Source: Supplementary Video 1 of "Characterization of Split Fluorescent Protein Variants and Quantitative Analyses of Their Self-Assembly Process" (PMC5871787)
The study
The authors make green, yellow and cyan variants of a split fluorescent protein. The large fragment is designed to fluoresce only after it binds a short synthetic peptide, M3. They measure the optical properties and assembly of the variants in vitro, then test them as protein tags in live human U2OS cells.

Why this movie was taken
It belongs to the tests of large fragments fused to the GPI-anchoring domain of CD14, a tag meant to direct them to the outer face of the plasma membrane. Transiently transfected live cells are given M3 peptide in the medium and imaged by TIRF, which excites only a thin layer next to the coverslip. One panel; signal is the complemented split protein, shown in yellow. The caption does not say which variant is filmed; the yellow display may mean a yellow variant or be only a display colour. Frame interval and scale bar length are not given. Many file frames are duplicates (about 258 distinct of 515).

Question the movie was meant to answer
Where is the fluorescent signal of the tagged proteins in the cell, and how does it behave over time?

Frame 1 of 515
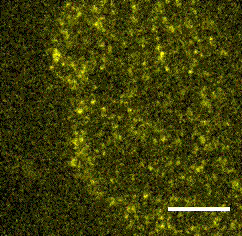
This is the underside of a live U2OS cell making a split fluorescent protein's large fragment fused to the GPI-anchoring domain of CD14. GPI-anchored proteins normally receive their lipid anchor in the ER, travel through the Golgi and reach the outer leaflet of the plasma membrane. Held there only by lipid, they usually diffuse laterally, sometimes pause in small clusters, and can be internalised and recycled. Here the fragment should become fluorescent once M3 from the medium binds and completes its barrel, so the signal should report tagged protein that M3 has reached. The movie tests whether that protein sits at the surface and whether it moves, clusters or disappears.

The complemented protein is already present, though sparse: dim puncta and diffuse patches cover the cell's footprint, ending at an irregular cell margin against darker, cell-free glass. Larger bright patches along that margin may be local protein accumulation, membrane folds or closer contact with the coverslip. Since TIRF excites only a thin layer, the pattern fits basal plasma membrane, but vesicles just beneath it would also appear. The puncta could be single molecules, clusters or endosomes; one noisy frame cannot separate these, show movement, or reveal how long M3 has been present.

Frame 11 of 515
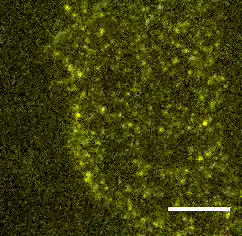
The complemented protein redistributes beneath a cell whose outline barely moves, but the loss of order is gradual. About half of the interior puncta still have a partner at the same place one frame later, a third two frames later, and by ten frames matches are no commoner than chance. The margin stays enriched overall, although its brightest patches, including the large one seen at first, break up or fade as others brighten. That makes stable clusters or fixed folds a poor explanation for those particular patches.

This turnover fits lipid-anchored proteins diffusing in the outer leaflet, with pauses or chance crowding making spots visible. Fluorophore blinking, bleaching, new M3 binding or vesicles entering and leaving the TIRF layer could look similar, and noise accounts for some of the flicker. At least one interior punctum, set back from the free margin, is present in nearly every frame, so a minority of the protein is held from the start. Overall signal shows no clear rise or loss, so net assembly or internalisation is not evident yet.

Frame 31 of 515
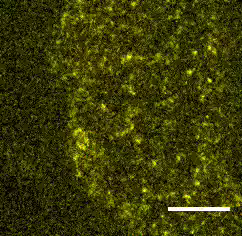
The tagged protein is still in flux across the basal surface, but some sites hold signal far longer than their surroundings. Inside the cell, near its free margin, the punctum present from the start still shows in nearly every image at almost the same place, wavering slightly and once becoming faint or displaced. A second site, deep in the footprint, is just as constant, while most spots are lost within a few frames.

Probably most molecules diffuse freely and a minority are held, for example in a small cluster, at an endocytic site, stuck to the glass, or in a docked vesicle. Successive molecules visiting one trap would look similar. One stretch of margin also brightens repeatedly, with its brightest part shifting within it, which fits a membrane fold or tight contact there that passing protein keeps refilling.

The outline and overall signal hold roughly steady, giving no sign of net M3 assembly, bleaching or internalisation.

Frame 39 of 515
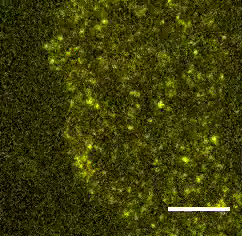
The tagged protein now looks like two populations: a fast one that reshuffles between images and a smaller one held at a few sites. A second held site strengthens this. Deeper inside the cell, a punctum stays near one spot throughout, although its brightness varies, while a neighbour lasts through the first few images and then fades. The punctum nearer the margin dims and returns, stretches into a short streak, and ends as a close pair displaced slightly toward the margin.

A single immobile molecule or protein stuck to the glass would not readily stretch like this. A small membrane fold, a moving vesicle or tubule, or a second molecule arriving beside the first would fit better, but noise prevents choosing.

Along the lower free margin, the enriched zone loses signal at one end and keeps it at the other, while protein also gathers at a margin bulge further along. Changing membrane contact or local crowding could explain both. The outline and overall signal still show no clear trend.

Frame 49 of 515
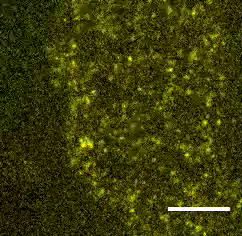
The tagged protein keeps mixing while some held sites come and go and others last. The pair at the punctum near the free margin does not last: its companion is gone in the next image, while the original site dims, returns and ends diffuse. That favours a second molecule or brief motion over a lasting fold or tubule. Further inside, a weaker spot recurs near one position in most frames of the interval, then blurs, though compression smooths the image there. The deep site held earlier persists almost to the end. By contrast, a bright interior punctum nearly vanishes at the next image and does not return. Unbinding, leaving the TIRF layer or bleaching could each explain this.

The lower margin remains enriched throughout, at about twice the interior level, but its brightest part shifts, ending as a compact cluster at the end that had been losing signal. Protein probably keeps exchanging through a persistent membrane contact or fold, although clustered vesicles are possible. The cell's outline holds, and overall signal shows no sustained change.

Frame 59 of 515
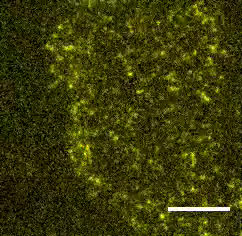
The tagged protein stays mobile while pauses of different lengths recur. At one interior site a short row of spots gives way to a bright punctum that holds nearly the same position for about five frames, then is largely gone from the current one. Not far from it, another interior punctum stays through almost the whole interval, so short and long holds occur side by side. A further punctum, nearer the lower margin, is lost quickly. Temporary trapping, or successive molecules visiting a small membrane domain, would fit. A vesicle docking and leaving, or bleaching, could look the same.

The compact cluster at the lower margin does not last. It shrinks, then signal spreads along the adjacent margin and gathers just beyond the original site, so this stretch ends as enriched as it began. The contact or fold there probably persists while its protein content turns over. Further up, a margin bulge that was dim becomes repeatedly marked by bright spots, without clear outward growth, so local filling or closer contact is likelier than protrusion. Nothing yet indicates net assembly or internalisation.

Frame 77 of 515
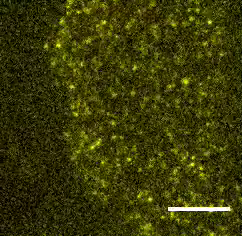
The tagged protein keeps exchanging through a margin whose shape holds, so local crowding changes faster than the cell's contact with the glass. At the lower margin bulge, protein gathers into a bright, patchy zone early in the interval, then thins to a few spots and is sparse by the current frame, while the edge there stays put. That supports refilling and emptying of a standing membrane region over growth or retraction, although small changes in closeness to the glass could contribute.

Just above the bulge, one margin site stays marked through several images, brightens late, then weakens, as temporary trapping or repeated visits would produce. In the current frame a short streak lies just inside the bulge and a bright punctum deeper in the cell. Each stands out only now, so the streak could be a molecule moving during the exposure, neighbouring molecules or a tubule.

Overall signal now sits slightly below its starting level, too small a change to read as loss.

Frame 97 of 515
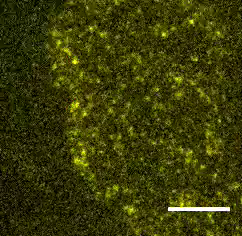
The tagged protein has refilled the lower margin bulge, and this time the filling lasts. The bulge is sparse at first, becomes patchy, and stays enriched through the rest of the interval while its brightest spots rearrange, ending compact along the edge. A margin site just above it also stays marked in most images. Because the outline barely shifts, protein probably exchanges through a standing fold or close contact that holds more membrane within the TIRF layer, although small changes in closeness to the glass could add signal.

The streak inside the bulge is gone by the next image, which favours a moving molecule or chance neighbours over a stable tubule. The deeper punctum lasts one image more, then only weaker, shifted spots recur nearby. Further from the margin, another patch recurs at one place through the last three images, as a trapping domain or slow endosome might. Signal above the glass is now roughly a tenth below its starting level, and the cell-free glass is fading with it, so slow bleaching or weaker illumination is a likelier reading than internalisation.

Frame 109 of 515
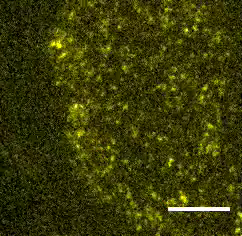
The tagged protein has thinned at the lower margin bulge and concentrated higher along the free margin. The bulge breaks into scattered spots early in the interval and falls from about twice to about 1.6 times the interior level, so the filling I called lasting was only a longer episode, though some enrichment remains. Protein may have diffused away, or the membrane there may have lifted slightly out of the TIRF layer.

Meanwhile, protein recurs at the upper margin corner through the second half of the interval and ends as a compact bright cluster. The margin site between these two regions stays marked in every image, though its shape keeps changing, and a patch deep inside the cell also persists, briefly elongating before becoming compact again. Sites lasting while their shapes change fit trapping domains or membrane contacts visited by successive molecules, although a docked vesicle could explain the interior patch. Most other interior spots are lost within a few frames. Signal is redistributed locally over this interval, with no net assembly evident.

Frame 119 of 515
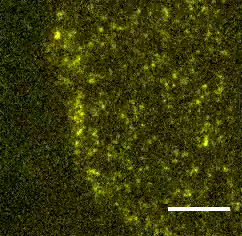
The tagged protein spreads along the cell's free margin, joining sites that had filled separately. The site midway along that margin starts as a rounded patch, stays compact for two images, then lengthens along the edge until it forms a narrow, nearly continuous strip. Because the edge itself barely moves, protein is probably filling a longer stretch of standing fold or close contact, although a slight lowering of the membrane toward the glass would look the same. Further down, beyond the bulge, a new stretch of margin gains bright spots over the last three images, while the bulge itself stays weak, so enrichment is appearing at a neighbouring site instead of returning to the old one.

At the upper corner, the compact cluster breaks into a diffuse patch, then scattered spots, and ends with one bright punctum displaced from the original site. A short streak just inside the corner lasts two images before blurring. Deep in the cell, one site recurs in most images while changing shape, which again favours a trapping domain or a docked vesicle. Overall signal shows no clear trend over this interval.

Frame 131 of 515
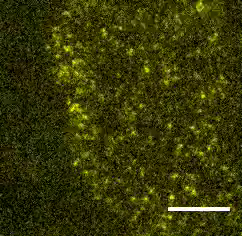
The tagged protein breaks up the narrow marginal strip while the edge stays put, so the strip was a passing pattern of occupancy. It still lines the edge two images in, shrinks to a compact patch, then fades as diffuse signal gathers just below it, and protein ends clustered in its upper part. Lateral diffusion through a standing fold or close contact still fits, as does slight vertical movement of the membrane.

Held sites keep their places better. The corner punctum stays for three images before fading, while signal builds up patchily just below the corner. On the margin just below the lower bulge, a punctum keeps nearly the same position throughout, brightest late and weak at the end, which suggests a trap visited by successive molecules. Inside the cell, another site goes from compact to paired, then elongated, then faint, as neighbouring molecules or a small vesicle or tubule might. The bright deep punctum seen earlier is lost by the next image. Overall signal shows no clear change over this interval.

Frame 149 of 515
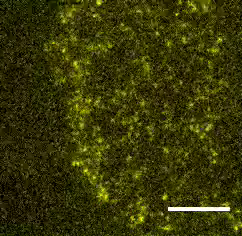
The tagged protein again fills a long stretch of free margin and then regroups within it, which supports a standing membrane zone whose occupants turn over. From the midway site down past the lower bulge, scattered signal becomes a narrow, nearly continuous strip halfway through the interval. It then breaks into patches and ends as a row of spots with a compact cluster below the bulge, while the edge hardly moves. That lower stretch gains about half as much signal again, whereas the bulge itself stays level. Lateral diffusion through a fold or close contact fits; slight vertical movement of the membrane could also alter the signal.

At the bulge's edge, one small site recurs with small shifts, blurring into its neighbours late on. At the upper corner, a punctum becomes a short streak, then rounds up and weakens, perhaps from local membrane movement or neighbouring molecules. Inside the cell, one site recurs through much of the interval before nearly disappearing; temporary trapping or a vesicle leaving the TIRF layer would fit. Overall signal falls by about a tenth during this interval, a fading that bleaching or weaker illumination could cause, and nothing suggests net assembly.

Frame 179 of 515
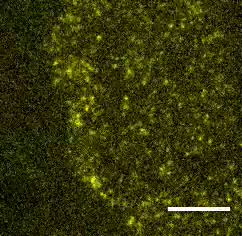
The tagged protein is now held longest on the margin just below the lower bulge, while most of the remaining surface keeps reshuffling. The cluster that ended the last interval fades early, but slightly higher on the same stretch signal recurs in every later image, shifting only a little and ending as a compact bright cluster. The stretch climbs to about twice the interior level, whereas the bulge above it, once the brighter of the two, is now weaker. Such persistence with changing brightness fits successive molecules visiting a trap in a standing fold or close contact; a docked vesicle is also possible.

The midway margin stays occupied but goes from patchy to paired spots, to a diffuse patch, then to separate clusters. A broad patch gathers just below the upper corner late on. With the edge almost still, lateral exchange remains likelier than membrane extension.

Inside the cell, a very bright punctum near the midway margin vanishes by the next image, through movement, bleaching or departure from the TIRF layer. Deeper in, another site lasts through the final three images, becoming paired or elongated, as neighbouring molecules or a small tubule might. Overall signal stays level over this interval.

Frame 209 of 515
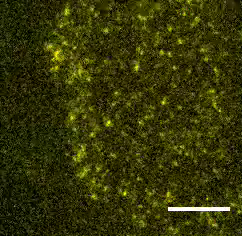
The tagged protein loosens along the lower margin and concentrates at the upper corner, while the edge between them barely moves. The lower margin stays marked in every image, but the compact cluster below the bulge becomes a patchy strip, then a row of spots, and ends as two diffuse patches displaced up the margin onto the bulge. A single docked vesicle is therefore less likely there than many molecules exchanging through a fold or close contact. The midway margin thins, though it stays well above the interior level, partly refills, and weakens again.

At the corner, signal first lines the edge above it, then a bright punctum appears and holds its place through the last three images, broadening into a cluster as the patch just below it thins. Protein may have moved between these neighbouring regions, but no molecule can be followed across.

Inside the cell, two bright puncta each last one image, whereas one near the lower edge recurs through the final three, consistent with temporary trapping or a vesicle. Net assembly is still not evident.

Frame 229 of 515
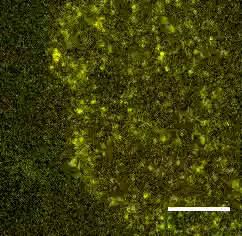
The tagged protein keeps redistributing within an almost fixed margin, and the upper corner shows that a dispersed cluster can re-form. The corner cluster breaks into scattered spots by the next image. Signal then concentrates just below and inside the corner, holding there as a compact cluster and then a close pair before fading, and the corner regains a bright patch near the original site just before the end. Repeated capture at a standing fold or close contact fits, though slight vertical movement of the membrane would also alter the signal. The lower margin thins throughout: the stretch below the bulge falls to the interior level and the bulge to about 1.3 times it.

Inside the cell, one punctum lasts through the early images, stretching before it goes, and another, nearer the corner, appears by frame 221 and brightens in place up to frame 228. Both fit temporary trapping or a vesicle visit.

Frame 229 itself repeats the movie's first image, so its brighter footprint, its patchy bulge and the absence of the held punctum say nothing about the cell now. Up to frame 228 nothing suggests net assembly.

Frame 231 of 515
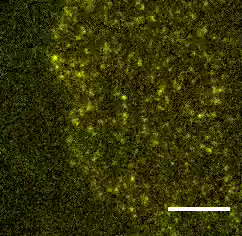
The tagged protein at frames 230 and 231 carries on from where frame 228 left it, because frame 229 repeats the first image. The upper corner keeps its bright patch, now more compact, and the lower bulge is as thin as it already was, so neither a sudden emptying nor a sudden dimming took place here. The two zones do differ, the corner well above the interior level and the bulge only a little, which shows that neighbouring parts of one standing margin fill independently.

Inside the cell, the punctum between corner and bulge is the one held since about frame 221, now shifted slightly deeper. Frames 230 and 231 are separate exposures that share about as many puncta as any neighbouring pair, so its survival is real, if brief, evidence of holding. A small trapping domain with successive occupants or a slowly moving vesicle would fit. Two frames are too few to judge assembly or loss.

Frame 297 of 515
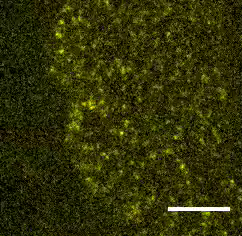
The tagged protein refills the lower margin bulge and leaves it again while the outline stays nearly fixed, so its thinning before frame 231 was reversible. A diffuse patch returns there first, thins, then spreads into a strip joined to the midway margin. Next, signal is strongest along the bulge's edge, near frame 275, and it ends weak and scattered. The midway margin regains a compact cluster, with a diffuse patch below it. The upper corner fills again, then disperses, leaving separate spots higher along the edge. Lateral exchange through standing folds or close contacts still fits, as do small changes in membrane height.

Inside the cell, the punctum between corner and bulge weakens and drifts off within about ten frames, yet its original position is marked again in many later frames, as a trap visited by successive molecules would be.

Overall signal keeps slipping, to a little under four-fifths of its starting level, and the cell-free glass fades in parallel. Bleaching or weakening illumination explains that more simply than internalisation, and nothing indicates net assembly.

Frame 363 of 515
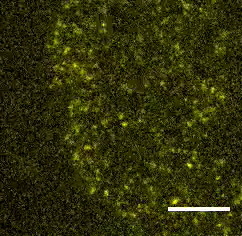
The tagged protein keeps visiting the same margin zones while its arrangement within them changes, which supports a standing edge with exchanging occupants. The midway margin's compact cluster loosens into a weak arc, breaks into spots, thins without emptying, then briefly forms a narrow strip before fading again. The lower bulge goes from diffuse to scattered, gathers a bright patch near frame 339, and ends with two separate spots. The upper corner drops to the interior level near frame 307, the one zone to lose its enrichment here, then refills, and protein ends spread in a broad patch reaching into the cell. With the outline nearly fixed, lateral exchange through folds or close contacts still fits, as does membrane settling slightly nearer the glass.

Deep inside the footprint, far from the free margin, one punctum is marked in about four of every five frames at nearly the same spot. So lasting a hold fits a docked vesicle, a stable membrane trap or protein stuck to the glass better than chance visits. Overall signal continues its slow fall, to under three-quarters of the starting level, without net assembly.

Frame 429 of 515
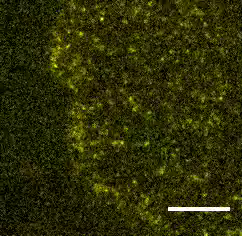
The tagged protein refills all three margin zones by the end, each by its own route, while the edge stays nearly fixed. The lower bulge goes from two spots to a broad streak, then a patch, then a compact band hugging the edge. It thins almost to the interior level soon afterwards, and then a short strip re-forms at its lower end and persists into the current frame. The midway margin stays weak through the middle of the interval, gathers a compact cluster near frame 425 that is among its brightest of the movie, and ends as a diffuse strip. The upper corner stays occupied throughout but rearranges repeatedly. Repeated filling of the same places suggests that the membrane zones outlast their occupants, although slight changes in height above the glass could also brighten them.

Inside the cell, the punctum held far from the free margin is still marked in more than nine of every ten frames, although fainter and sharper spots come and go around it. A docked vesicle, a lasting trap or protein stuck to the glass would fit.

The footprint still stands out clearly, but overall signal is now about 30% below the start, with the glass fading alongside, so bleaching or weaker illumination remains the simplest reading.

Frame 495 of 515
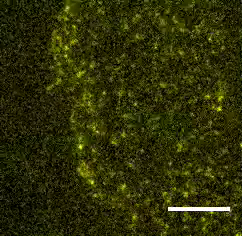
The tagged protein passes between linked and separate arrangements along a nearly fixed margin, which again suggests that the membrane zones outlast their contents. Early on, signal runs almost continuously from the midway margin around the lower bulge. The midway part then thins and the bulge breaks into spots, before a bright midway punctum and a compact bulge patch stand out now. The upper corner stays occupied, alternating between a bright cluster, an arc and a broad patch, and near frame 440 reaches its strongest enrichment of the movie. Lateral exchange fits, as do small changes in height above the glass.

Just outside the edge below the corner, a spot in one image is followed by a short streak at nearly the same place. A narrow tapered projection about a fifth of a scale bar long stands there when many frames are averaged, faintly from early in the movie and more clearly now. A small standing protrusion or retraction fibre, through which protein passes, therefore fits better than chance.

Inside the cell, one site near the midway margin recurs through the last three images, shifting slightly toward the edge and ending as a pair, as a moving vesicle or successive molecules might. Overall signal has levelled off, with neither assembly nor further loss over this interval.

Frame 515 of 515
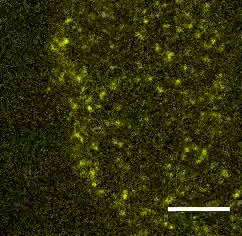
The tagged protein ends the movie still exchanging through the same margin zones, with clearly held sites inside the cell. Just inside the free margin below the upper corner, a weak spot is lost within a few frames, then recurs at almost the same position for most of the rest, brightest midway. Deep in the footprint, the punctum held for some 200 frames is often marked still. These are the better evidence for local trapping, by a small membrane domain or fold, although a docked vesicle or protein stuck to the glass would also hold position.

At the corner, signal loosens into scattered spots and re-forms as a compact cluster, while the lower bulge passes from patch to strip to separate spots. The streak outside the edge breaks into spots and re-forms in the same place, so a small standing protrusion with varying contents remains the best reading.

Across the movie, the pattern best fits tagged protein at the basal surface, mostly mobile and a minority held, collecting in margin zones that outlast their contents. It cannot exclude vesicles just beneath the membrane. Signal above the glass fell by about a quarter and then levelled off, which bleaching could explain, and net assembly is never evident.

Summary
This U2OS cell makes a split protein's large fragment fused to the CD14 GPI-anchoring domain. M3 from the medium should complete the fragment and make it fluoresce, and the lipid anchor should let it diffuse in the outer leaflet. Times are frame numbers, because the interval is unknown. Frame 229 repeats frame 1 and shows nothing about the cell at that moment.

At frame 1 complemented protein already covers the basal footprint as puncta and diffuse patches. About half of the interior puncta have a match one frame later, a third two frames later, and few beyond chance after ten, which fits diffusion, although noise, blinking and bleaching contribute. A minority hold far longer: one site near the free margin through the first 30 frames or so, others for 40 to 50 frames, and one deep in the footprint in most frames from about 300 to 500.

Protein repeatedly enriches and thins at the upper corner, midway margin and lower margin while the outline barely moves. The lower bulge holds about twice the interior level through most of frames 31–100; the stretch just below it takes over around 150–200 and returns to the interior level by 228. The corner peaks near 107, reaches the interior level near 307 and peaks again near 440. Standing folds or close contacts with exchanging occupants fit; small changes in membrane height remain possible. Signal above the glass falls to about 70% by frame 429 and then levels off.

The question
The movie answers partly. Signal lies within the cell's footprint, in the thin TIRF layer, and is enriched along its free margin, commonly 1.5 to 2 times the interior level. That fits basal plasma membrane, though vesicles just beneath it would also appear. In worm muscle, M3 supplied outside cells did not activate intracellular split-GFP (PMC4199201), so the signal here probably began at the surface, but nothing in the movie tests this. Over time most signal redistributes within a few frames, some sites hold, and margin zones strengthen and fade over tens of frames. CD14 on the underside of macrophages likewise combined mobile molecules with an immobile fraction of about 15% (PMC7652837). Net assembly is not seen. The fading is not specific to the cell, because the cell-free glass dims in parallel, so it does not show internalisation. Without a frame interval or a scale value, diffusion rates and pause durations cannot be measured.

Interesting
First, margin zones outlast their contents, and neighbouring zones change independently: near frame 307 the corner has lost its enrichment while the midway margin keeps its own. A small tapered projection below the corner also stands through most of the movie. Folds or adhesive contacts may hold more membrane in the TIRF layer; in another cell line, apparent clusters of the GPI-anchored protein CD59 vanished once membrane topography was factored out (PMC11217499). I am fairly sure of the recurrence, less of the cause. Interior patches of similar size fluctuate about as much in relative terms, so the standing enrichment is more distinctive than the flicker. Co-imaging an inert membrane dye, with interference reflection for height, would separate local protein enrichment from extra or closer membrane.

Second, some interior sites hold signal while dimming, returning or becoming paired (1–31, 41–83, 221–231, 300–500). GPI-anchored Thy1 and prion protein show repeated immobilisation lasting seconds (PMC5691105), so traps are plausible; a docked vesicle or protein stuck to the glass is an alternative, above all for the longest hold. I am confident of the holding, not of its cause. Faster single-molecule tracking, a clathrin or caveolin marker, and a non-permeant quencher or acid wash would help.

Third, signal fades and then levels off. Clearly bright puncta become about a quarter fewer while the brightest dim by only a tenth, which suits loss of fluorescent molecules by bleaching, though weaker illumination could contribute. The plateau might reflect diffusion from unilluminated membrane or continuing M3 binding; this is a guess. Washing out M3, varying illumination and measuring recovery after local bleaching would test it.

